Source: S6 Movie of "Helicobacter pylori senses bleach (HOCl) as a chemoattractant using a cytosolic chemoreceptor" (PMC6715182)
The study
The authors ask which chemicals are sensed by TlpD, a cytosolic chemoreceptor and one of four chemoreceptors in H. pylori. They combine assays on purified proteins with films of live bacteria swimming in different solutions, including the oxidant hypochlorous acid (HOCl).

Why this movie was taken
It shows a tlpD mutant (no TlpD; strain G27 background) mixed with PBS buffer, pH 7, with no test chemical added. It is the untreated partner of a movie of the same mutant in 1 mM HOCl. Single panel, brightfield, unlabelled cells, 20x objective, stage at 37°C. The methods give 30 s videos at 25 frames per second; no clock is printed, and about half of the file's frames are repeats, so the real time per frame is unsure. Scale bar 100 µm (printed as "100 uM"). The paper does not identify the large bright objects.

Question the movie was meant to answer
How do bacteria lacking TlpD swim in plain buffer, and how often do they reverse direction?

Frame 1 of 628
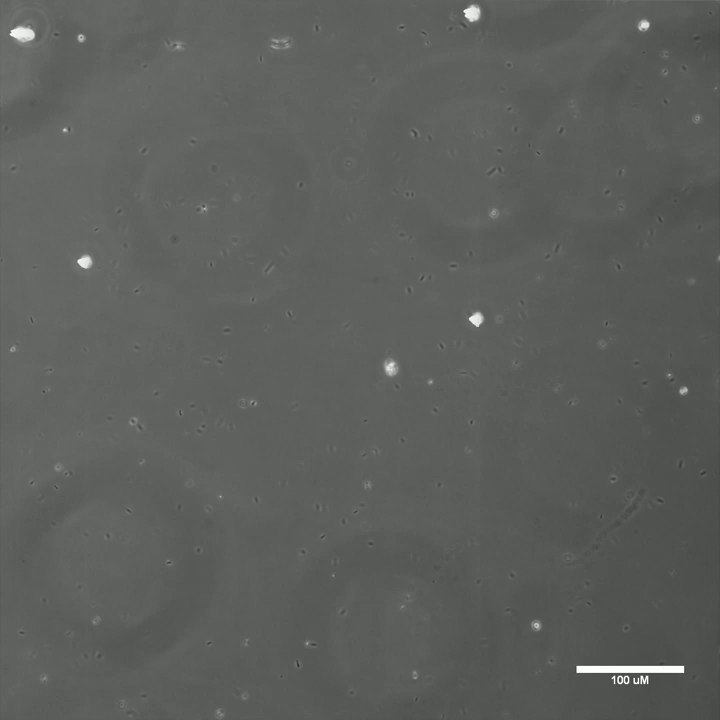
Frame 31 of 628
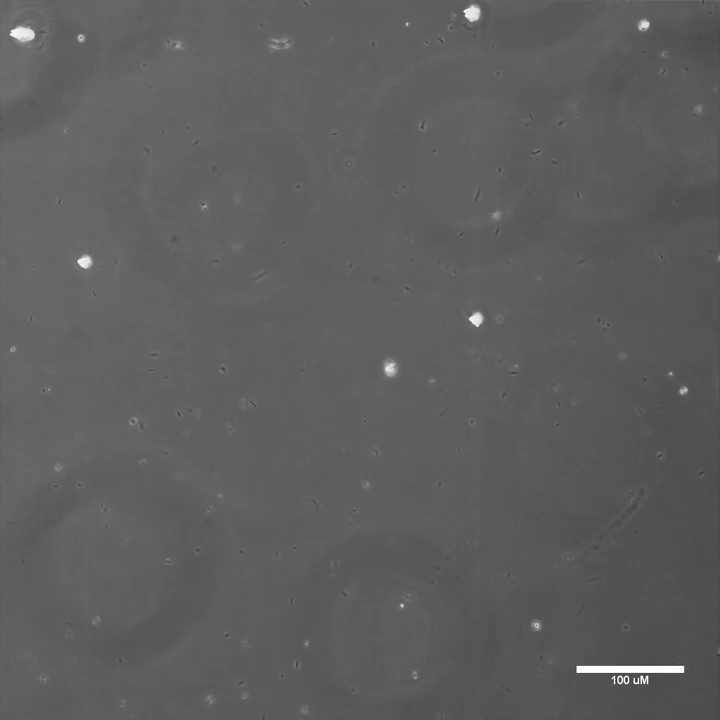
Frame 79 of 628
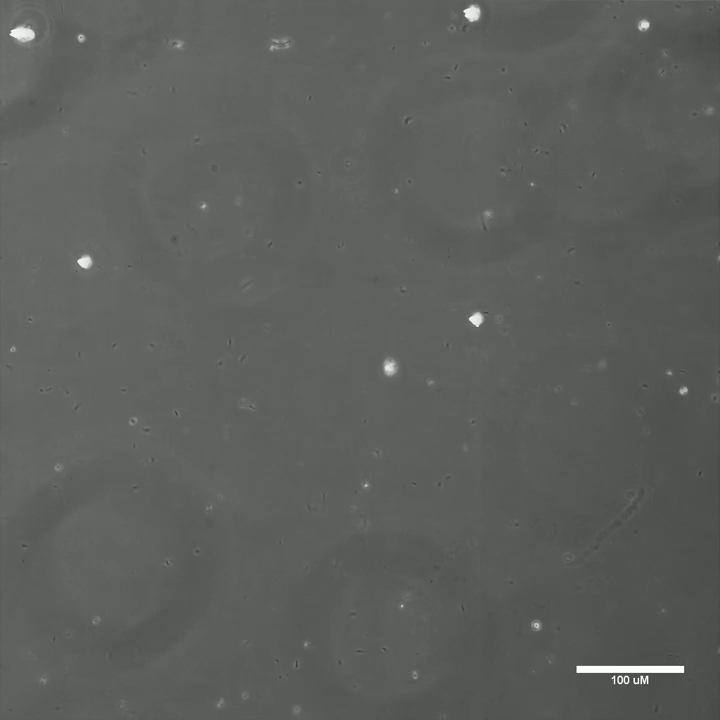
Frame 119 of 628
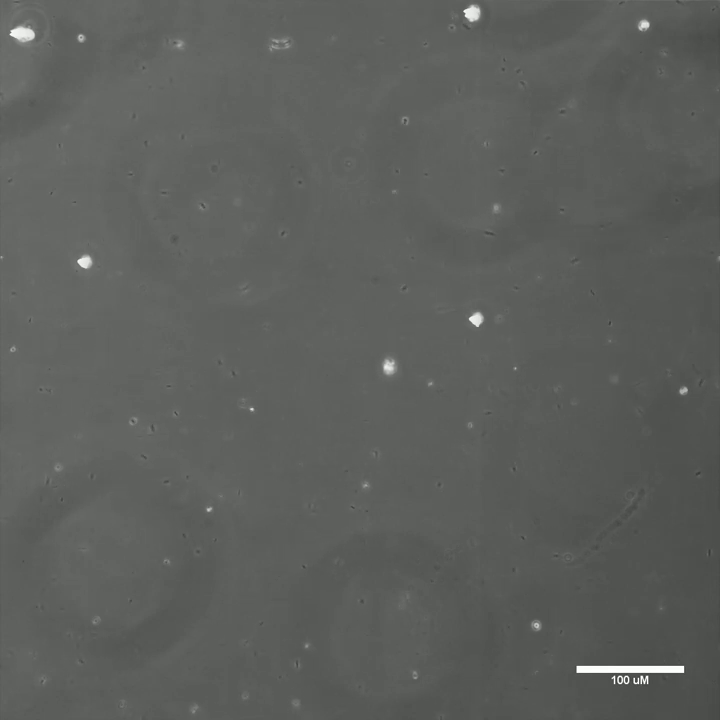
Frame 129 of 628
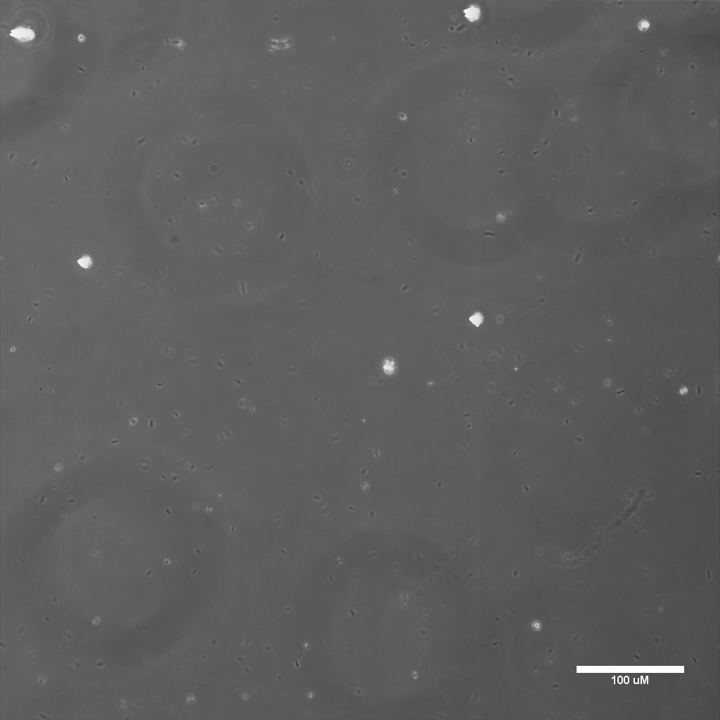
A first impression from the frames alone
One-handed bending may work as a switching assay that needs no visible reversal. The track counts in the summary give 102 long tracks bending more than 90° anticlockwise and none clockwise, against 51 and 43 in the wild-type movie. Established: wall circling changes sense with motor direction. Inference: handedness reads the motor's state even in short tracks, and suggests that TlpD supplies most of the switching drive in energy-poor buffer. A different share of cells at the two walls, or a different focal plane, could also make wild type look mixed.

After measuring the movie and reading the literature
Bending direction depends on wall and motor
Stomach bacteria lacking the TlpD sensor nearly all curve one way in the plane of focus, but out-of-focus cells in the same film and a non-switching mutant in another film curve the opposite way, so direction alone does not reveal what the motor is doing.

What cannot be tested here comes first. No film records its wall or focal depth, so wild type and tlpD cannot be matched. The one direct test of the switching assay in wild type failed: bends flipped at 17 of 36 reversals, no better than chance.

H. pylori swimming beside glass curves because body and flagella roll in opposite senses. Reversing the motor reverses the bend; so does moving to the opposite wall.

The observation is confirmed. In-focus tlpD cells gave 96 anticlockwise to 0 clockwise and 139 to 2 with two detectors. Merging repeated tracks leaves 57 sites to 1. Wild type is mixed: 33 to 17 tracks, 24 to 12 sites, 88 to 84 arcs. Crowding alone does not explain this: main detections overlaid to wild-type density stayed 694 to 16. Errors on slow, reversing cells were not simulated.

'None clockwise' holds only in focus. Once halos are removed, out-of-focus cells in the same film are 11 of 11 tracks clockwise, at 4 sites, one followed by eye. They are probably at the other wall; backward swimmers are not excluded.

The interpretation is partly supported. cheA lacks the kinase that drives switching. In HOCl it is one-handed, as the principle predicts, but clockwise: 70 of 75 sites. The films are not mirrored, and HOCl does not flip tlpD, 67 of 71 sites. The simplest reading is focus on the opposite wall. Against it, cheA in buffer is not cleanly one-handed, 11 to 3 sites, so the expected positive control is weak, and cheA + HOCl has too few true out-of-focus cells, 2 against 1, to show the second wall. Bending bias within one plane may be informative; its sign across films is not. In tlpABC, bends flipped at 6 of 6 reversals, but the strict cut kept one pair, unflipped.

The source paper reports the biology as reversals per second: wild type 1.77, tlpABC 1.47, tlpD 0.53, cheA 0.32 (Fig 5; S7 Fig). That already suggests TlpD supplies much of the drive in buffer. 'Energy-poor' is untested. Handedness is absent from the parts read.

The assay is published: a 2021 eLife paper reads motor sense from circling in H. pylori, finds only one direction in cheY mutants, and classes non-reversing cells this way. What is left is one unreported tlpD example and a caution to record the wall. Interest is low.

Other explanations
1. Wild type looks mixed because both walls or several planes contribute. For: main holds two planes of opposite hand; wild-type reversals flip only at chance, 17 of 36. Against: in tlpABC bends flipped at 6 of 6 reversals, CW faster in 5 of 6, so switching can show this way; but the stricter cut kept 1 pair, unflipped. About 40% as a major contributor.
2. Tracking errors on crowded, slow, reversing wild-type cells. Against: crowding alone gave 694/16. For: wild-type tracks are short and slow, and errors on reversing cells were not simulated. About 20% as a major contributor.
3. cheA + HOCl film mirrored: contradicted by a check. About 3%. Playing the film backwards would also flip the hand and was not tested; unlikely.
4. HOCl reverses the hand: tlpD + HOCl stays 185/8. About 3%; not tested in cheA, whose buffer film leans ACW.
5. cheA locked in the opposite motor sense: loss of cheY gives only the default sense. About 5%.
6. Main out-of-focus circlers are backward swimmers, not at another wall: not excluded. About 10%.

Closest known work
Nearest: PMC7834020 (opened; eLife 2021). H. pylori near a surface circles clockwise, viewed from the bulk, when motors turn counterclockwise, and the reverse in the other mode; the clockwise mode is about 1.6 times faster (116 cells); more than 150 cheY-mutant cells made only clockwise circles; cells that never reversed were classed by circle direction; urea pushes cells to one mode. Same: the proposed assay, including the no-reversal case. Differs: bottom wall known; no tlpD strain in the passages read. Left as new: only an unreported tlpD example, and a caution about which wall is filmed.
PMC6715182 (source, opened): same films, reversal rates.
PMC11237671 (opened): lists chemotaxis mutants by smooth/CCW or reversal/CW bias; no tlpD row in the passage read.
PMC11634455 (opened): review; no tlpD handedness in the passages read.
PMC13001251 (opened): the swimming search words found no match.
PMC4820699 (abstract only): TlpD governs behaviour at low energy.
PMC4959281: not available.

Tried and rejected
Mirrored films: rejected. Crowding as the cause of mixing: overlay stayed 694/16. HOCl flipping the hand: not seen in tlpD, 185/8. Bend flips at reversals as a test of switching in wild type: failed, 17 of 36; only 2 pairs under the strict cut, 1 flipped. In main no apparent reversal flipped the bend, 0 of 9 and 0 of 11; they may be collisions or tracking errors. In tlpD + HOCl 2 of 9 flipped, in cheA + HOCl 3 of 9, although cheA should not switch, so these counts contain errors. Core and halo contrast to tell walls apart: no clear answer. Bright cells in cheA + HOCl first gave 3 ACW, 24 CW, seemingly against a second wall; all but 3 tracks lay beside dark in-focus rods, so they are halos. Bright tracks elsewhere, halos not removed: wild type 23/13, cheA buffer 0/3, tlpABC 9/19, tlpD + HOCl 8/6.

